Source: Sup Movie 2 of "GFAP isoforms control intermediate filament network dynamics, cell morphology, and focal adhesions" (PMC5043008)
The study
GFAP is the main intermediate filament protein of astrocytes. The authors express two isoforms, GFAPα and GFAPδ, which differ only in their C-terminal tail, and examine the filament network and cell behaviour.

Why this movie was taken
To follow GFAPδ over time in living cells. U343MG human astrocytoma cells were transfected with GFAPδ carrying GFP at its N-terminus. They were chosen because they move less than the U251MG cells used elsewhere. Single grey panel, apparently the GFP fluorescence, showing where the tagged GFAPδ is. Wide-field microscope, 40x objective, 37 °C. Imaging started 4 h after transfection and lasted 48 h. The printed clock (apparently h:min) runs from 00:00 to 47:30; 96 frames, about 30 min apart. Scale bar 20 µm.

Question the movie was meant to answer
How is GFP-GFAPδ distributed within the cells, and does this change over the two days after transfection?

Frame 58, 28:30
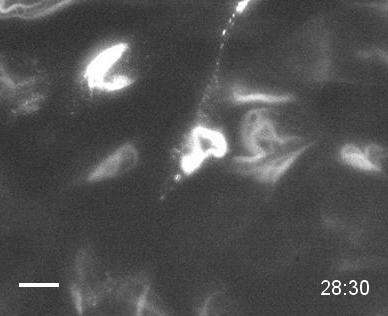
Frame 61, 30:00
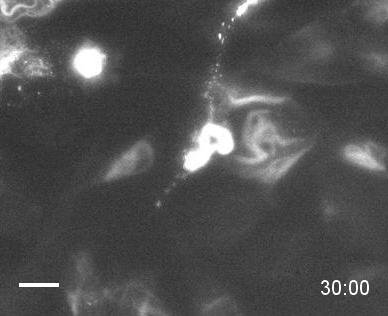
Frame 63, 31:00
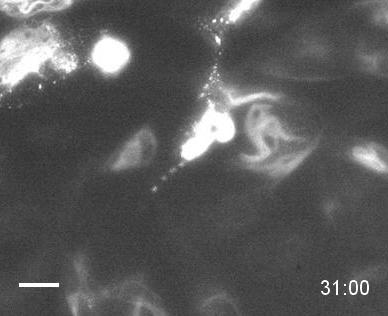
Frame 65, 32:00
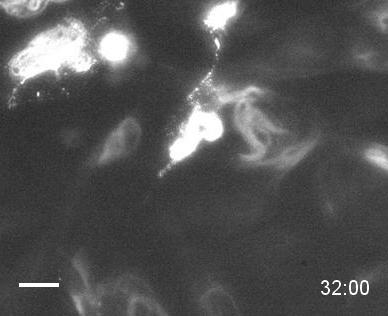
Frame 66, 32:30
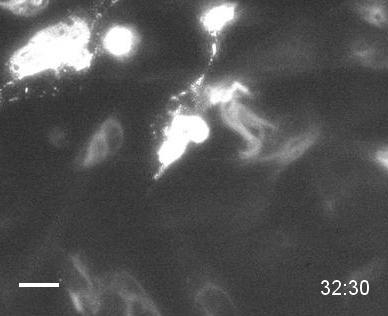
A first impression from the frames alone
Network collapse may pass from cell to cell in order of contact. Seen: a bright beaded strand grows down from an already dense cell and approaches the cage's upper end at 27:00-28:30, as the cage begins to pack and saturate. A speckled zone between strand, cage and streak-shaped cell then builds up (29:30-32:00). The streak collapses at 32:30 and the looped cell beneath it packs at 36:00-36:30. The left-hand cell, not visibly touching this group, stays open throughout. Known: intermediate filament networks are mechanically coupled through cell junctions, and some cells exchange material through thin bridges. Inference: contact could transmit a pull, or pass seed-like assemblies, so that neighbours collapse in sequence and not only by their own dose. The notes treat the strand only as a possible mechanical link. Against it: few cells are involved, and the far-side cell later collapses without a visible partner.

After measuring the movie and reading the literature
Filament collapse does not visibly spread between cells
In one group of tumour cells, filament networks packed up one after another, but the beaded thread said to carry the collapse appeared after the first cell was already beading at both tips, and across 42 packing events in the field neighbours were no closer in time than chance.

The finding proposed that collapse of the GFAPdelta network passed along a chain: from a dense upper cell, down a beaded strand, to a caged, a streak-shaped and a looped cell. The decisive tests, a membrane marker, label transfer or strand cutting, cannot be run on this recording, so cause remains untested.

In this one chain the events exist, in about that order. The strand is continuous by frames 54-56, the cage packs over 55-62, the streak at 66-67 and the upper part of the looped network at 73-75; the left cell stays open. The details do not fit a relay.

This file is a crop of Sup Movie 1, so there is no independent repeat. The wider view shows that the upper mass was absent until frame 51, then condensed together with the cage. The cage had puncta beyond both tips by frames 35-38, puncta extended from both ends of the strand, and packing began at the far end. At frames 85-87 the upper mass merges into the caged cell, which becomes one ball. I infer that strand and mass are probably one process of the caged cell; Sup Fig. 5c shows a single cell with that layout. A second cell that fused or was engulfed is not excluded.

Across the field, 3 of 42 packing events followed another within 100 px and 10 frames, against 3.3 expected (p=0.71), and 36 of 42 had no saturated object within 60 px beforehand. A first count had favoured spread (p=0.008), but many of its close pairs were one cell counted twice; after merging by eye, unblinded, p=0.41. The test finds strong imposed waves and misses weak ones about half the time.

Dose is only partly supported as the cause. The cell that stayed open was dimmest, but the streak was at least as bright as the cage and packed ten frames later. The paper says that collapse depends on concentration and that squiggles join the collapsed mass.

The nearest papers opened are GFAP-containing nanotubes between glioblastoma cells and keratin bundling that propagates in stretched epithelia. Nothing beyond them is established here.

Verdict: a real sequence in one chain; the relay between cells is not supported. Independent collapse is about 80% likely.

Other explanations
1. Spread by contact (seed transfer or pull). For: order in 1 chain, visible beaded link, speckled zone beside the streak, and the cage-streak order that brightness does not explain. Against: tip puncta precede the link, packing begins at the far end, hours of earlier proximity without collapse, 3 of 42 field onsets follow a neighbour against 3.3 expected. About 0.04.
2. Two cells joined by a GFAP-containing nanotube, without causing collapse. For: such nanotubes exist between glioblastoma cells. Against: upper mass is absorbed at f85-87 and shows no nuclear shadow while faint; no membrane marker. About 0.25; compatible with independent collapse.
3. Sister cells sharing plasmid dose. For: an apparent dividing pair elsewhere in the field. Against: no division seen in the chain. About 0.1.
4. Streak and loop are one cell contracting in stages. For: one joined object from f67 to the end. Against: separate structures for over 20 h before. About 0.4 for this part only.
5. Saturation or drift. Background steady, and shape changes are visible below saturation; it hides inner structure after f60 but does not create the sequence. About 0.03.

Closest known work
PMC5043008 (opened): same movie; dose-led collapse and puncta joining the mass; no neighbour claim.
PMC10598779 (opened), nearest for the strand: GFAP is part of tunnelling nanotubes between U87 glioblastoma cells that move mitochondria; no passing on of network collapse.
PMC13558057 (opened), nearest for the idea: keratin bundling starts in a few stretched epithelial cells and propagates to neighbours, tested against chance; other filament, tissue and trigger.
PMC5719970 (opened): human astrocytes pass aggregated alpha-synuclein by contact and nanotubes; different protein.
PMC3376126 (not opened, listed): withaferin A gathers vimentin near the nucleus, dose dependent.
Left as new: nothing established; GFAP collapse relayed between cells was not found in print, and is not shown here.

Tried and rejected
A first field-wide test seemed to support spread: 52 automatic onsets, pairs <80 px, mean difference 16.5 against 25.6 frames, p=0.008. Thumbnails showed that many short-interval close pairs were one cell detected twice, one moving cell, or an apparent dividing pair drifting; the cage's two ends counted as two cells. After merging, p=0.41-0.62 (with ambiguous pairs merged 0.54-0.83). Merging was by eye and not blinded, so this negative rests on that step. An imposed wave was recovered at 73-97% if half or more of the cells followed a neighbour, but only 47-65% if 30% did. A directional test (earlier neighbour, 3 radii and 3 windows) gave p=0.33-0.89 in all 9. Distances are from onset centres, so 'no saturated object nearby' does not mean no contact with dim or unlabelled cells. Chain-wide intensities were not used, as the cells merge into one object. A dose-sets-the-order explanation was weakened: streak matches or exceeds cage brightness before packing later. Sup Movie 1 was rejected as a replicate.

